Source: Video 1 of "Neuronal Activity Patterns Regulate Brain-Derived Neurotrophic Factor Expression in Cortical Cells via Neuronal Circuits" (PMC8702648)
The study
The authors put a luciferase reporter driven by Bdnf promoter IV into scattered upper layer neurons of organotypic rat cortical slices, and image the light from single living cells to ask how neuronal activity relates to Bdnf promoter activity.

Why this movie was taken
It is part of the basic description of the reporter under a uniform chemical stimulus. Slices about 1 week in vitro, when spontaneous activity is very low, are given high potassium (KCl, final 25 mM), which depolarises cells. Single panel, greyscale: bioluminescence from luciferase with luciferin in the medium, brighter when more luciferase is active; no excitation light. EMCCD camera, 20x objective, 4 × 4 binning, 5 or 10 min exposures, one image every 30 min; the legend gives 15 h, before and after KCl. According to the legend, red "KCl" lettering marks when KCl is added. Scale bar 50 µm (the unit is garbled in the legend). No clock is visible in the two frames checked.

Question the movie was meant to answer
Does the luciferase signal of individual neurons change over the hours around KCl addition, when, and is it alike in all cells?

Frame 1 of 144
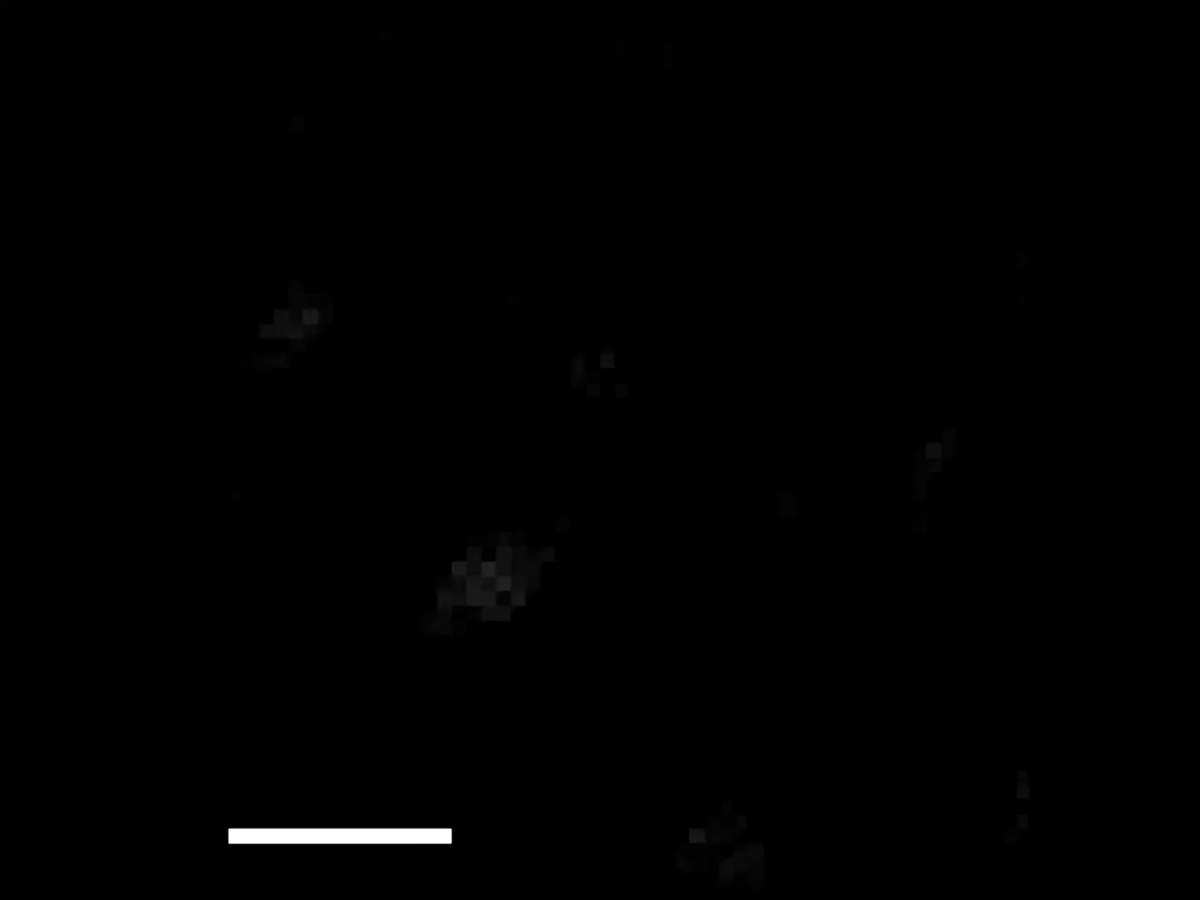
The system is a cultured slice of rat cortex in which only scattered upper-layer neurons carry luciferase under Bdnf promoter IV, so most of the tissue is present but dark. In other cortical neurons, depolarisation opens voltage-gated calcium channels, especially L-type, and calcium signalling to the nucleus activates factors such as CREB at promoter IV. The neuron normally uses this route to turn activity into BDNF, which supports synapse growth and maturation. Here the promoter makes luciferase instead, and its light follows transcription only after mRNA and protein have accumulated, and fades as they are lost. Raising KCl to 25 mM will depolarise all the cells together, largely bypassing differences in synaptic input, and so test whether their promoters respond alike.

No KCl lettering is shown, so the neurons are presumably still at baseline. Promoter output is low: about five cells emit light faint enough to need strong brightening, as expected in a quiet slice. One neuron, with a glow roughly 25 µm long that fits a cell body, clearly exceeds its neighbours. That may reflect a more active promoter, but also more reporter copies or a shallower position. The isolated specks cannot be assigned to cells, and neurons below detection may appear later.

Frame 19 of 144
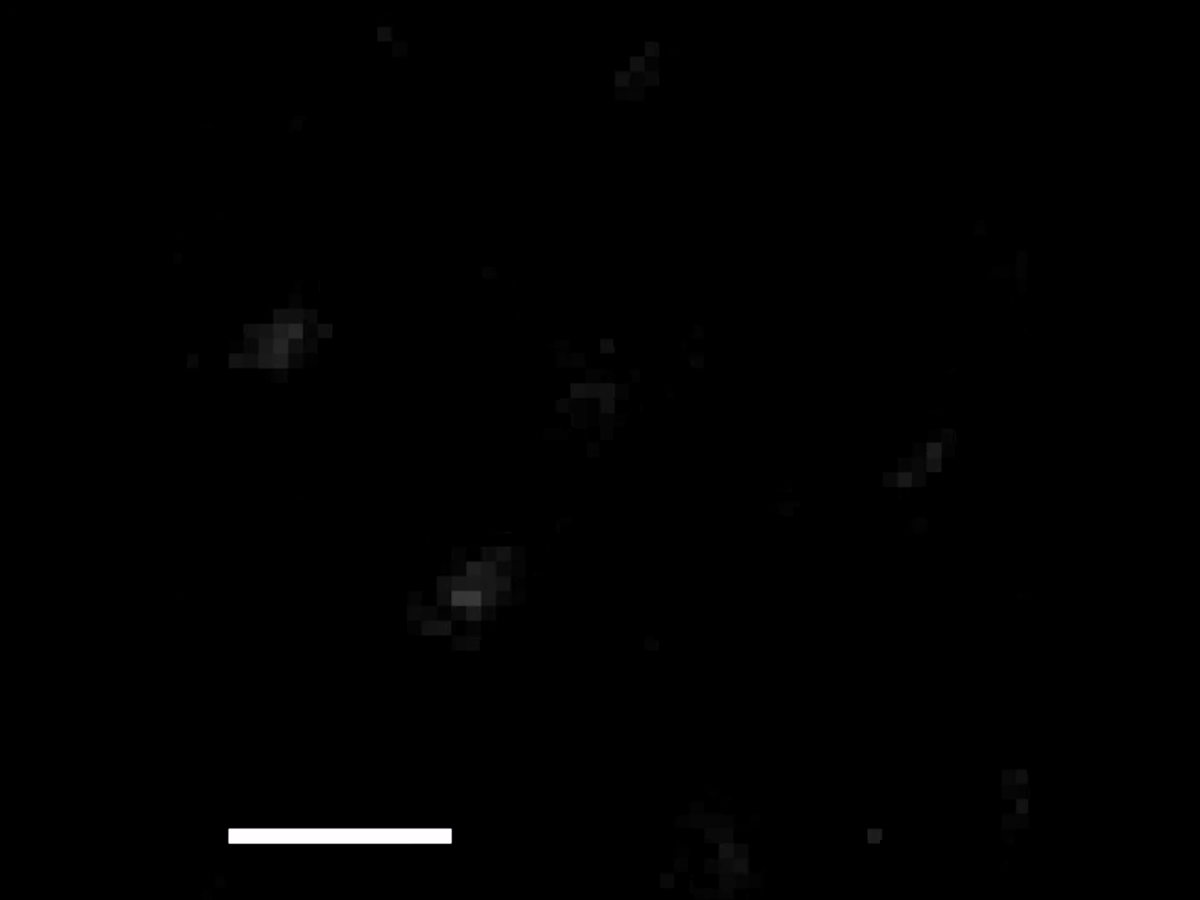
Before any KCl mark appears, the neurons already differ in their promoter IV output, and some drift upward while others hold steady. The second-brightest neuron gains light over successive exposures to about two and a half times its start, although it remains below the brightest, which changes by only about a tenth. The central and thin far-side neurons climb by a similar multiple or more, and the uppermost neuron, undetectable at first, becomes a small, persistent source. The cell at the lower edge shows no clear trend beyond flicker, which is large because so few photons are collected.

A slice-wide rise in luciferin or oxygen should also have lifted the brightest cell, so the uneven gains point to cell-by-cell change. The display hides the faintest light, which exaggerates the multiples in dim cells. Probably sparse spontaneous firing, or a lingering response to handling, lets luciferase accumulate in some neurons, although small shifts in depth could contribute while the tissue drifts a few micrometres. All output remains low, giving an uneven baseline for judging KCl.

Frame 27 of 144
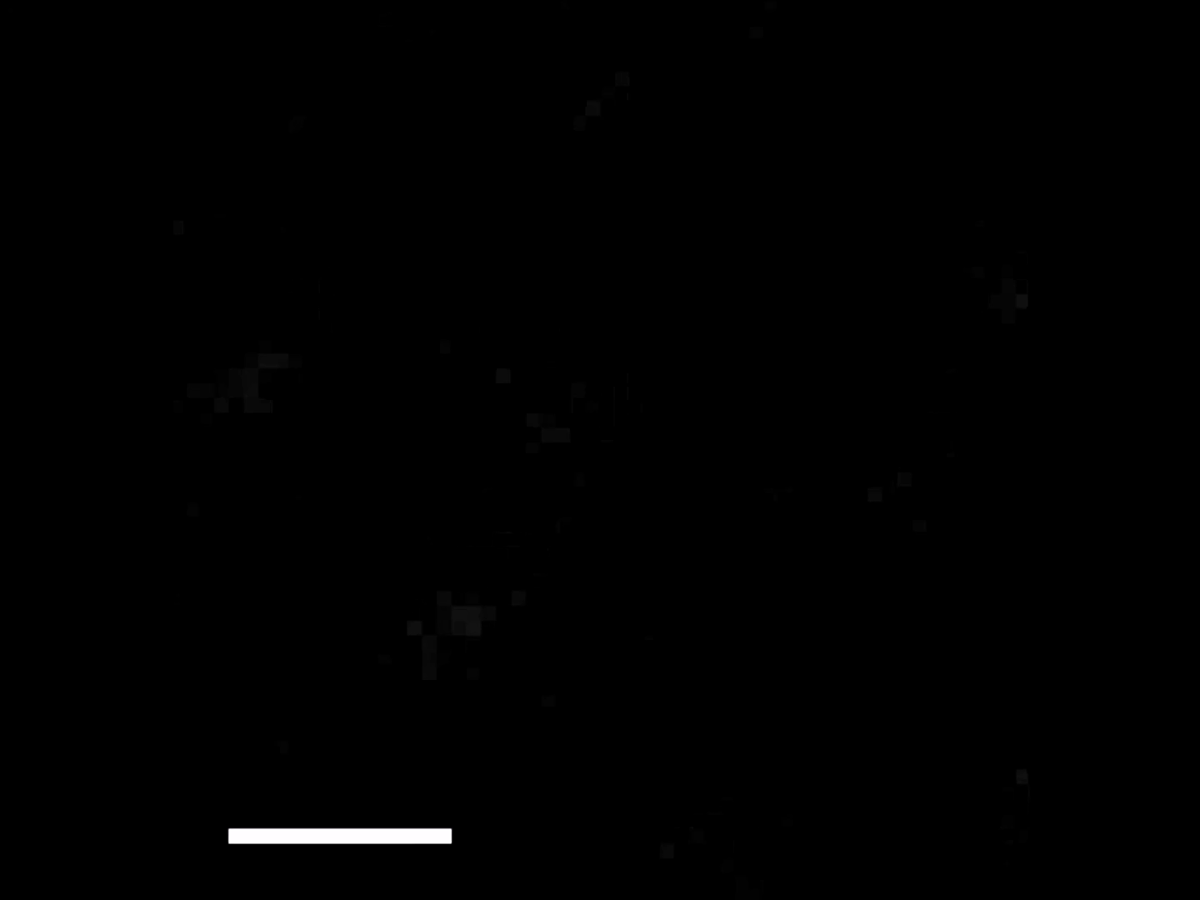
The neurons lose most of their detectable light together, too fast and too uniformly to be promoters switching off one by one. They still glow at nearly their earlier level midway through the interval, then all the clear central sources fall within what is probably one 30 min imaging step. Luciferase already in a cell usually takes hours to decay, so even a complete stop in transcription should not do this.

The whole tissue also shifts by roughly 10 µm while the neurons keep their arrangement. That suggests the dish was handled, perhaps for KCl addition, and some of the dimming may be lost focus. A shared fall in luciferin, oxygen or ATP could also dim luciferase; strong depolarisation can burden ATP through ion pumping, but no KCl lettering appears here to time it. The cells at the far edge stay visible, probably because the shift brought more of them into view. No promoter IV induction is visible yet.

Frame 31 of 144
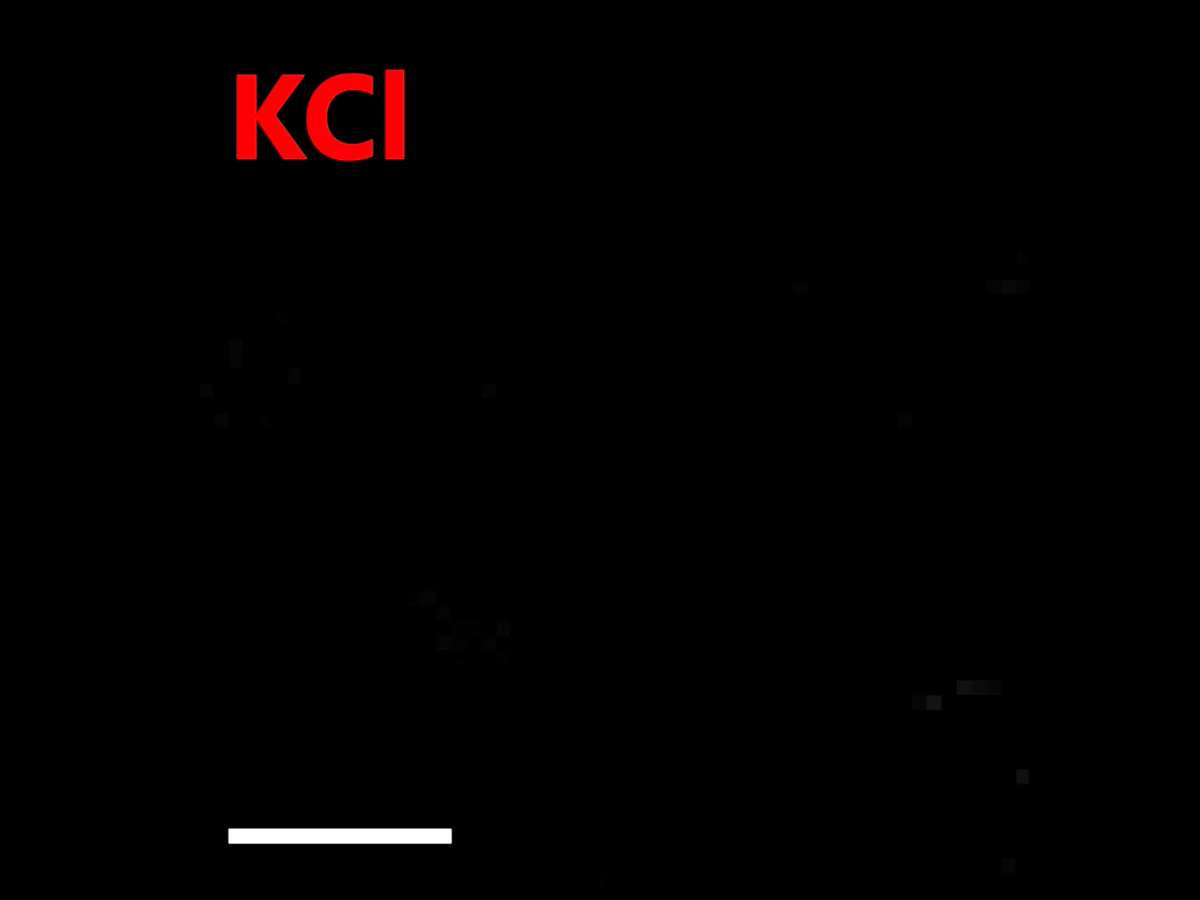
The slice is now marked as receiving KCl, so its neurons should be depolarised and admitting calcium, but promoter IV shows no visible response yet. The mark appears with the very next exposure, about 30 min on, and luciferase needs time for transcription, mRNA export and translation before light can rise.

Instead, the neurons dim again. The lower-middle neuron, brightest at baseline, and the second-brightest one break into a few barely detectable patches, and the central neuron is lost. The cells keep the displaced positions they took at the first drop, so further sideways movement does not explain it, though focus could. Because the first drop came before the mark, handling or a shared temperature, luciferin or oxygen change fits that drop better than potassium, unless the mark lags the addition. Depolarisation could now add to the dimming, by taxing ATP or acidifying the cytoplasm.

The far-edge cell persists but is dimmer, and a small new glow appears below it. One exposure cannot separate an early responder from noise.

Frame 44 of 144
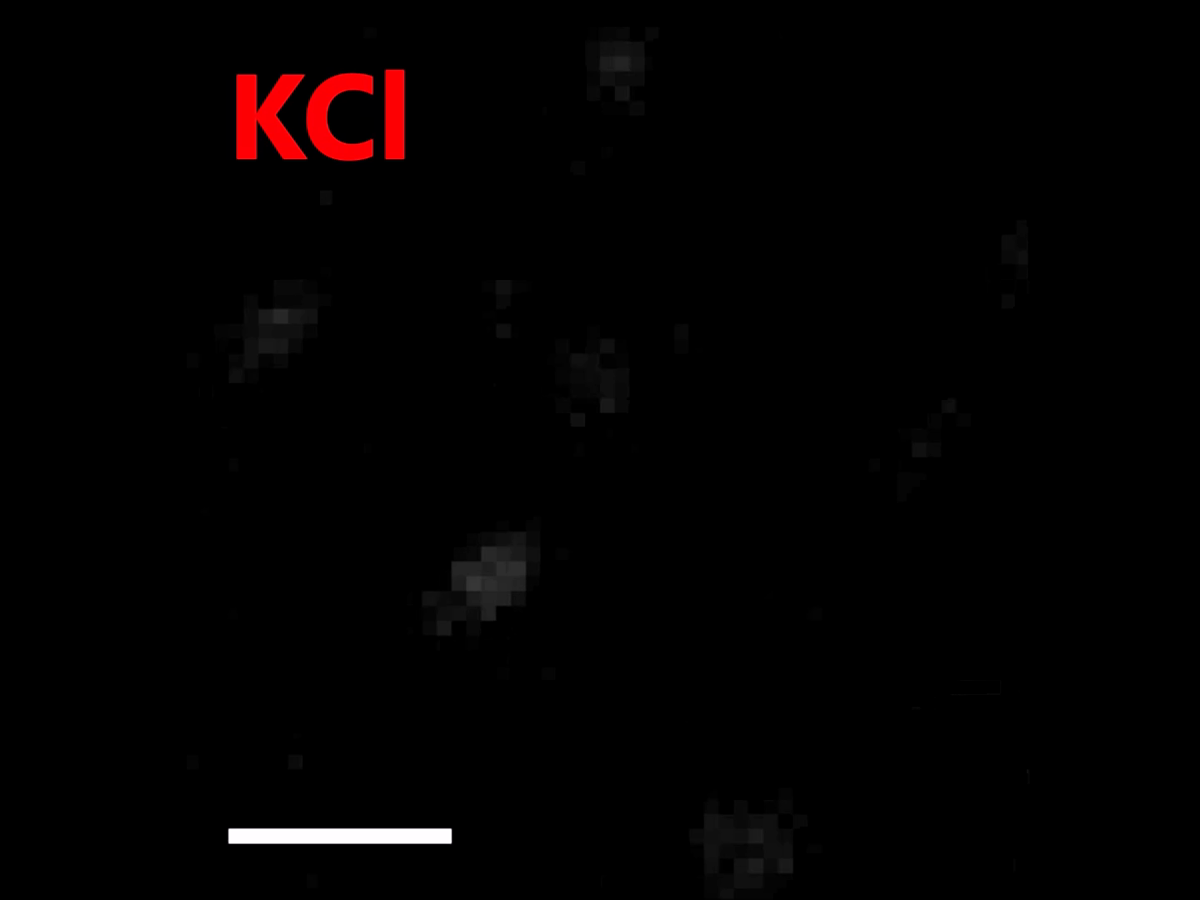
The neurons first return to roughly their old light about an hour after the KCl mark, and only in the next exposure, at about 1.5 h, do several exceed it, the first change that fits promoter IV induction. They stay almost dark for the first two exposures carrying the mark. Then the whole tissue slides back by about 9 µm, nearly to its position before the dip, and at least five cells reappear in that same step. Most regain about their baseline light or less, so this step is mainly recovery: movement and dimming began and ended together, which points to handling, focus or temperature rather than to new enzyme. Only the uppermost neuron comes back clearly brighter, at nearly three times its earlier light.

The next step looks different. The lower-middle and central neurons reach nearly twice their baseline, and the lower-edge and uppermost ones more than three times. That delay suits calcium entry followed by transcription, export and translation of luciferase, but has to continue to be convincing.

The response is uneven: the second-brightest baseline neuron is barely above its start and the thin far-side one still below it, perhaps through differences in calcium entry, reporter copies or depth. The glow low on the far edge that I noted as a possible early responder has vanished, so it was probably not one.

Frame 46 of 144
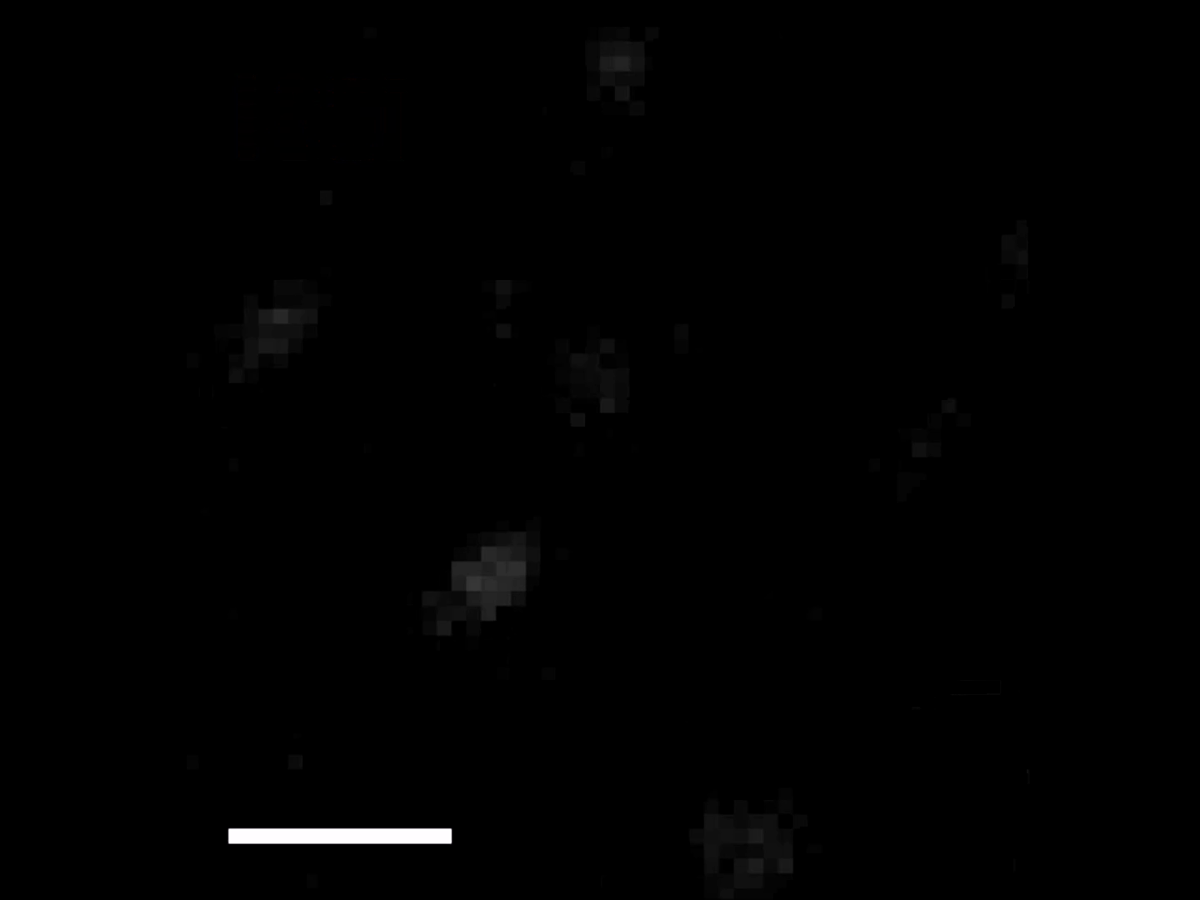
The neurons show no new change in promoter IV output, because the same 30 min exposure is still on screen. Every cell, from the leading lower-middle neuron to the faint thin one, has the same pattern of light as before, even down to the noise specks. The state is therefore unchanged: several neurons stand two to nearly four times above baseline, more than recovery from the earlier dimming alone would give, while the second-brightest baseline cell and the thin one have only regained their old light or less.

Only the KCl lettering has gone. Because the legend says it marks addition, its loss need not mean washout, and the neurons are probably still in raised potassium and depolarised. Even if potassium were removed, luciferase mRNA and protein already made would keep the cells glowing for some time. The useful test is whether the next exposures climb, and whether the weak neurons follow the leader.

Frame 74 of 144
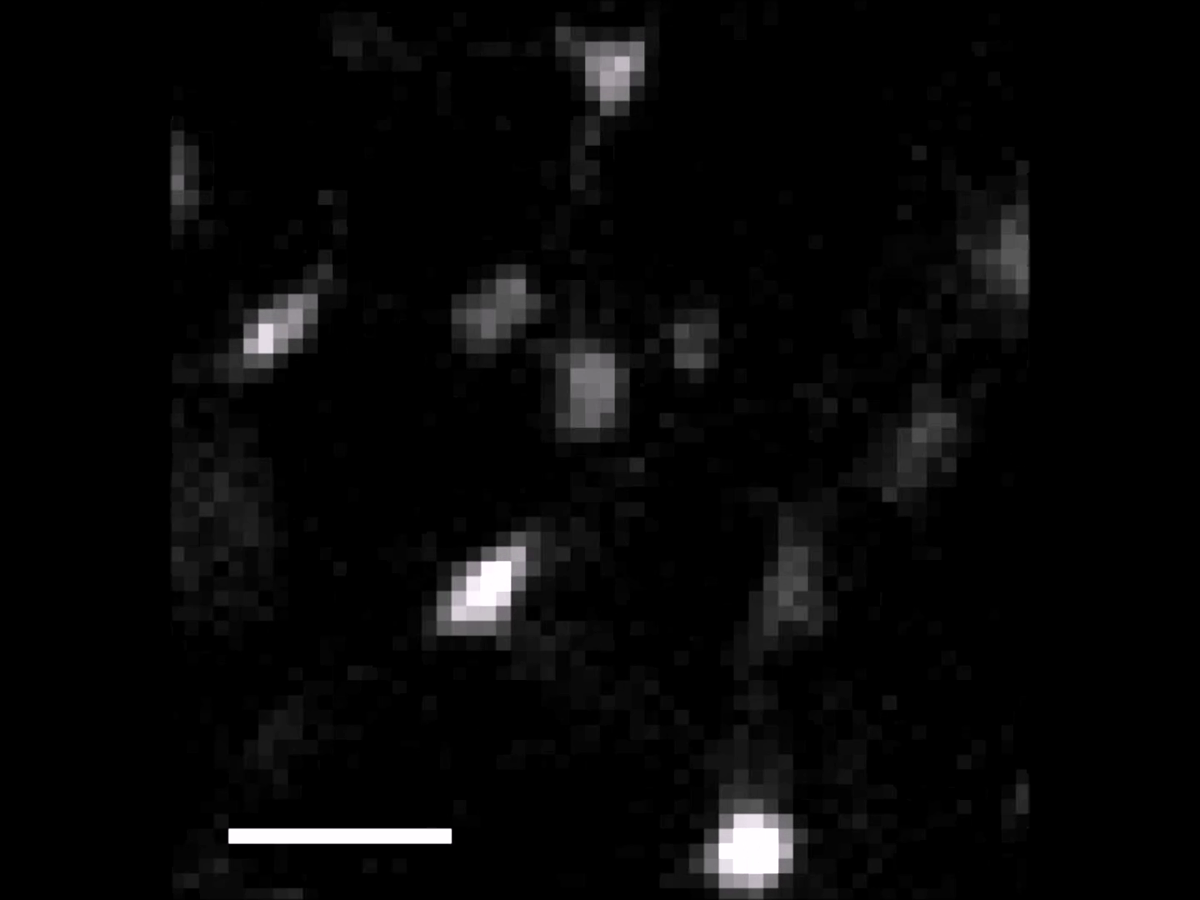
The neurons are now strongly inducing the promoter IV reporter, with light climbing step after step over roughly 3.5 h, to about 5 h after the KCl mark. Cells that needed strong brightening at baseline are now plain as recorded, so recovery from the earlier dimming cannot explain the rise. Sustained calcium signalling is probably keeping transcription on, or existing mRNA is still being translated, so luciferase is made faster than it is lost.

The response is shared but not alike. The central, uppermost, thin far-side and second-brightest baseline neurons follow the leader, while the lower-edge neuron overtakes it and both reach display white, hiding further differences. Neurons previously at or below detection emerge, including one adjoining the central cell and one above the lower-edge cell that lags the first responders by about 2 h, through later induction or simply a low starting level. The lower-edge soma also tightens, from about 20 to about 16 µm across before it saturates, while the thin far-side cell broadens, so a tilt in focus may exaggerate the first gain and understate the second. A faint streak below the uppermost soma is probably a dendrite filling with luciferase.

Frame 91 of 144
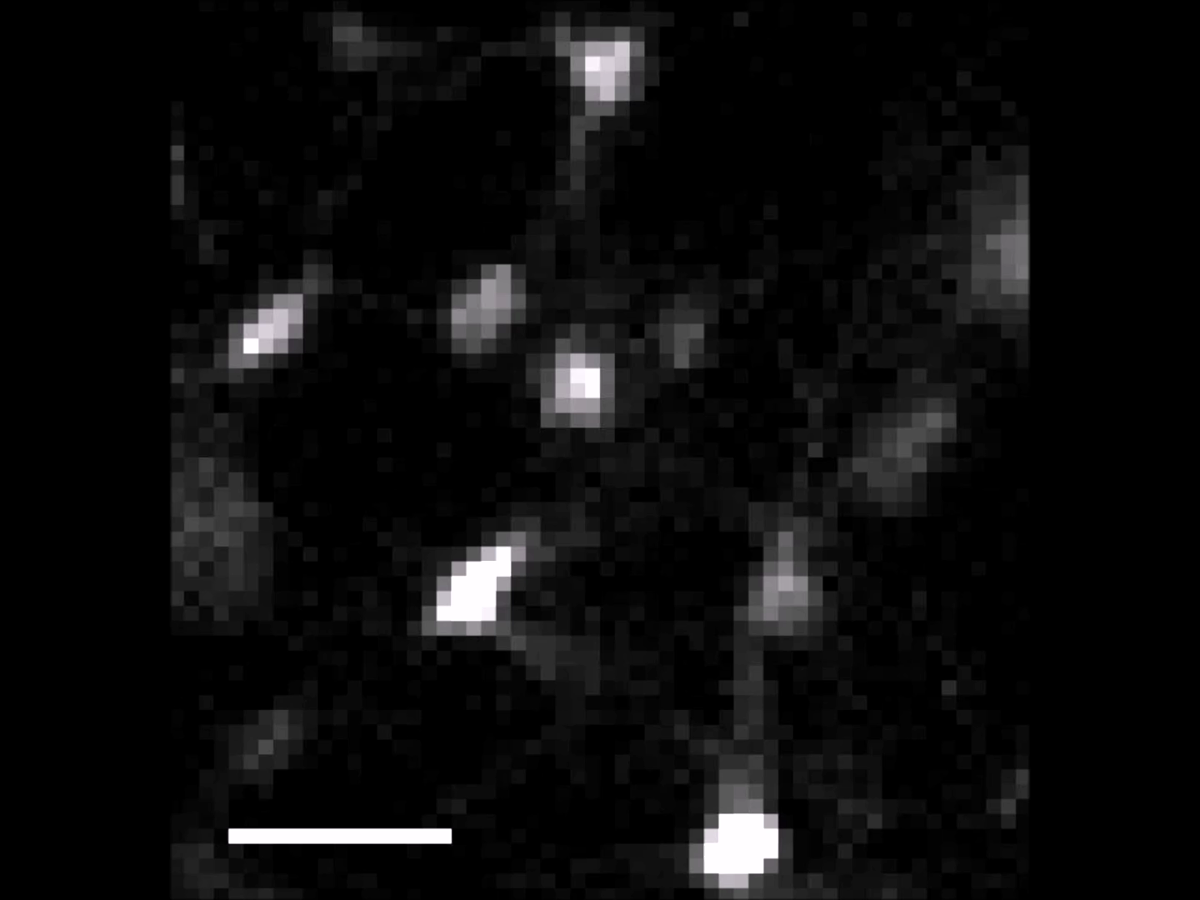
About 7 h after the KCl mark, the neurons are still adding luciferase, but at increasingly different rates. The central neuron climbs at nearly every step until its core reaches display white. It, the uppermost neuron and the one adjoining the central cell all gain by about half, and the late one above the lower-edge cell nearly doubles. The second-brightest baseline neuron gains only about a quarter, while the small neuron beside the central one stays roughly flat, so a shared rise in luciferin or oxygen is unlikely to explain the differences. In the small cell, synthesis and loss of luciferase may already balance, or its calcium response may be weaker. The thin far-side neuron gains too, but its image keeps broadening, probably as it leaves focus. The two leaders are too saturated to tell whether they have peaked.

Luciferase is also becoming detectable in neurites. The streak below the uppermost soma strengthens, supporting the dendrite reading, and similar processes become plain from the lower-edge and lower-middle cells, probably as soluble enzyme spreads from the soma. The process above the lower-edge cell reaches the late neuron, so either cell could own it. A broad glow at the edge beside the lower-middle leader and a faint neuron below it also brighten, suggesting deeper or weaker cells are responding too.

